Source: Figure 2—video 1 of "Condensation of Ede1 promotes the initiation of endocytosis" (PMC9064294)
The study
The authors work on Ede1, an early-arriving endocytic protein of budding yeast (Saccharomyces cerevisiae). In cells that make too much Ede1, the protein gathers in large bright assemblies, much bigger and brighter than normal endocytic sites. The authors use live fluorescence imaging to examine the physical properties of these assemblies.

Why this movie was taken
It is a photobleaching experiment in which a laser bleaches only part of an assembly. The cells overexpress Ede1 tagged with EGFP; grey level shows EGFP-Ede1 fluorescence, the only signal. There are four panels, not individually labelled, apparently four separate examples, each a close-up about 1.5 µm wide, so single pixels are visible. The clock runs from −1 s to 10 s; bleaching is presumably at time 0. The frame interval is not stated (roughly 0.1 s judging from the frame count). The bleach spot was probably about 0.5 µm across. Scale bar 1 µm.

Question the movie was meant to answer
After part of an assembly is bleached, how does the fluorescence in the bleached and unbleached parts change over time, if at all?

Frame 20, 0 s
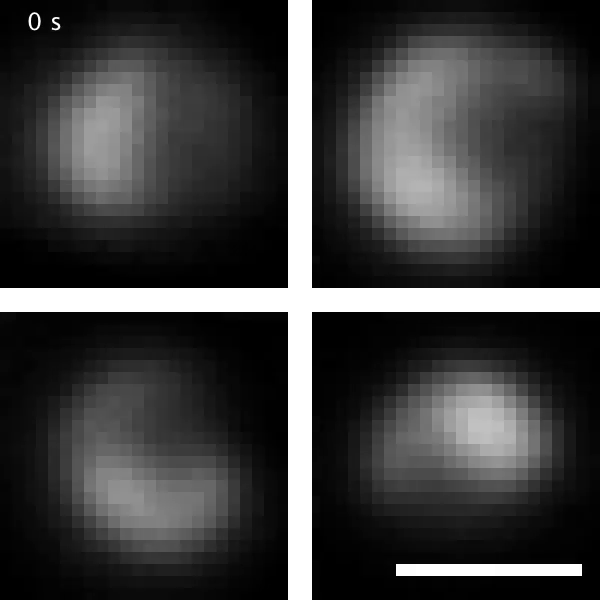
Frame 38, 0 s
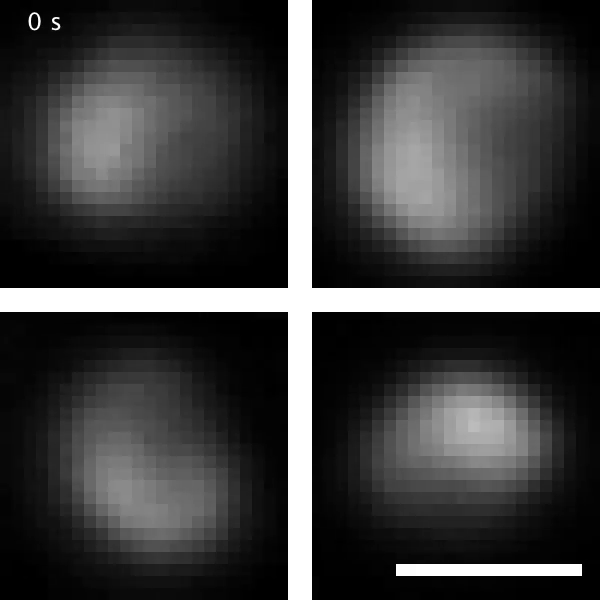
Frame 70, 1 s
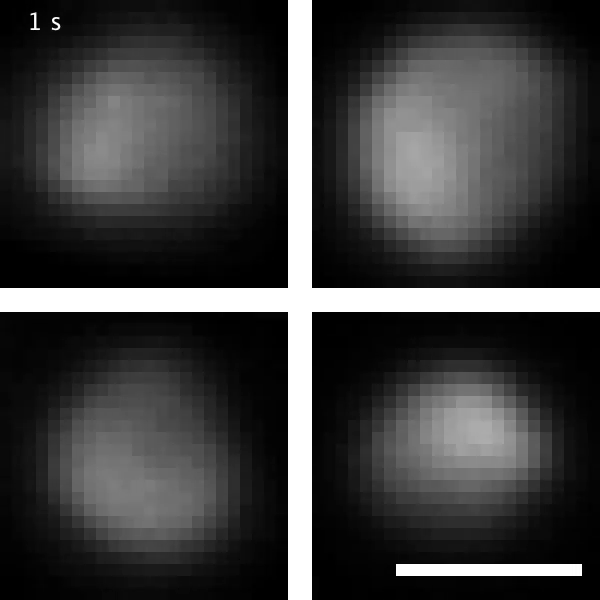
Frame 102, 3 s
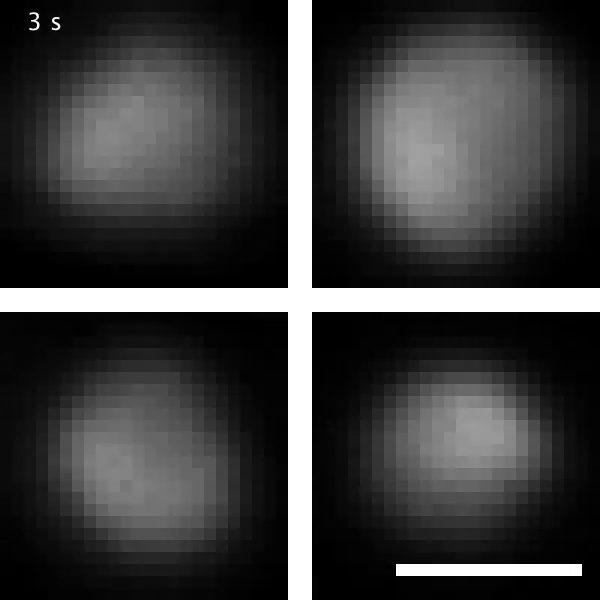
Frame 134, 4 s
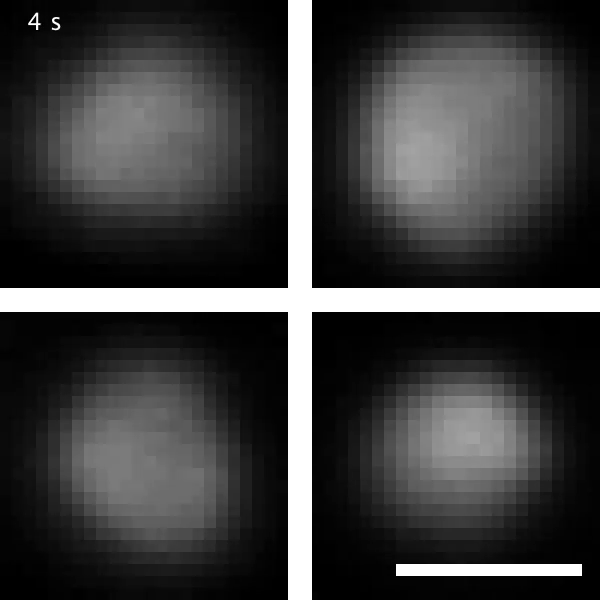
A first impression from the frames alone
Ede1 redistributes inside each assembly: the bleached side fills while the spared side fades, within an outline that holds. Seen: the dark side brightens from the border inward, the bright side dims over the same seconds, and total signal changes by only a few percent. The hollow of the C in the largest body fills from its flanks. Cytosolic refilling would not dim the spared side, imaging bleach would not fill the dark side, and rotation would move the bright cap without lowering its contrast. Inference: bleached and fluorescent Ede1 swap places through a dense but mobile interior, with diffusion of order 0.01 µm²/s. A mostly rigid aggregate is excluded. This fits a liquid-like condensate but does not prove one.

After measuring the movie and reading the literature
Ede1 evens out fast inside its clumps
After part of a large Ede1 clump is bleached, the dark part fills and the spared part fades until they match within about ten seconds (4 of 4 clumps), so Ede1 is mobile there; the source paper already reports this, and the movie alone does not prove that all the movement stays inside the clump.

The test that matters most did not come out cleanly. If Ede1 only diffused sideways inside each body, a diffusion model should beat a model of uniform exchange with the cytosol. With blur modelled and both models checked on simulations, diffusion wins narrowly in 3 of 4 bodies over the first 3 s, and exchange wins in 3 of 4 over 12 s; the real bodies fall between the two simulated cases. Fixed cells, unbleached neighbours and the cytosol are not in the movie, so they could not be checked.

What is seen is solid. In 4 of 4 bodies the bleached part brightens while the spared part fades. The darkest third rises from 0.26-0.36 of its pre-bleach level to 0.43-0.56; the brightest third falls from 0.70-0.84 to 0.56-0.59; the total changes by at most 7%. Images are stored twice, so there are 129, about 0.1 s apart. Two bodies seem to keep some asymmetry, but they drifted by 1 to 1.5 camera pixels; aligned, all four even out with a half-time of 2.3-2.5 s. Filling from the border inward is clear in 2 of 4.

So Ede1 in these four bodies is mobile, and a mostly rigid clump is excluded. By which route it moves is inferred. The first reader's argument that cytosolic refilling could not dim the spared side is wrong if the pulse also dimmed the cytosol. Against exchange as the main route: the bleach pattern changes shape more at 1 s than simulated exchange in 4 of 4, although by 2 s two bodies lie nearer exchange; each body ends near its own mean; and whole-condensate recovery in the paper is about ten times slower, in another strain. I put diffusion inside the body as the largest contributor at 70%, with a uniform component beside it. If diffusion is assumed, D is 0.010-0.026 µm²/s. Rotation and imaging bleach fit badly. The authors bleach-corrected their movies, which weakens the constant-total argument but not the opposite changes.

None of the main finding is new. The paper states that the two regions 'equalized within several seconds' and that Ede1 diffuses within the condensates. Figure 2C shows the top-right body and 2D averages 14. The two-sided signature is known from half-bleach work on other condensates, which also warns that partial recovery curves alone do not identify the mechanism. A bleached GFP-Ede1(366-900)-2xPH structure stays uneven for 80 s.

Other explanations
1) Exchange of the whole body with a cytosol that the pulse also dimmed to about half. The first reader's argument that 'cytosolic refilling would not dim the spared side' fails: with a dimmed pool it does. It needs K 0.34-0.40/s. FOR: better 12 s fit in 3 of 4; the free mixed fit over 3 s also puts much of the change in the exchange term (K 0.15-0.23/s with D 0.005-0.008). AGAINST: pattern correlation with t=0 falls below the exchange simulation in 4 of 4 at 1 s (0.987/0.974/0.989/0.980 vs 0.993-0.996, SD 0.002-0.004); needs cytosol brightness to match each body's mean; 22 s whole-body FRAP. But at 2 s TL and TR lie nearer exchange (0.978 and 0.968; diffusion 0.969, 0.938; exchange 0.984, 0.990), BL nearer diffusion, BR between. As sole or main cause about 15%; as a contributor likely.
2) Mixing in depth or out-of-focus light giving a uniform component: untested; about 10% as main cause.
3) Rotation: rotated post-bleach image leaves rms 18-30 grey vs 5-12 for the scaled pre-bleach image; rotation combined with drift was not fitted. About 1%. Drift is real but cannot make the effect in the still BR body.
4) Imaging bleach: bleach-only fits rms 21-28 vs 4-9 for the models with mixing. <1%.
5) EGFP dark-state recovery: may add a few percent to the total, cannot dim the spared side (inference).
6) Repeated frames are plain doubling; the movies were bleach-corrected, which weakens the constant-total argument.

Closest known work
Nearest: PMC9064294 (source, opened): same experiment, movie and conclusion. Left over here: the spared-side numbers, the drift, a rough D, and that a diffusion-only reading does not fit cleanly.
PMC9758202 (opened in passages): half-bleach of other condensates; bleached half gains while unbleached half loses ('preferential internal mixing', dip >10%). Same signature; different proteins and normalisation; warns that partial FRAP recovery curves alone cannot identify the mechanism.
PMC10792233 (opened in passages): FRAP of Ede1-GFP puncta, half-time 4.55 s; no two-sided mixing seen in those passages. This fast Ede1 turnover keeps exchange possible.
PMC12370899 (opened in passages): Eps15 droplets in vitro; homologue, no such bleach in those passages.
Wilfling 2020 and Day 2021: only seen as citations, not opened.

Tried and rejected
Incomplete mixing or an immobile part in TL and BL (29% and 27% of contrast left raw): explained by drift. The claim in my first draft that spatial shape rules out exchange: withdrawn after a check. One-parameter diffusion: residuals rms 5-10, above noise 3-4. Spared-side drop as proof of a barrier at the condensate edge: dropped, since normalisation differs from PMC9758202 and the exchange rate comes from another strain. Figure 4 video 1 as a drift baseline: different magnification and no bleach, not used. A check returned nothing and a check crashed after one panel; both replaced by a check.

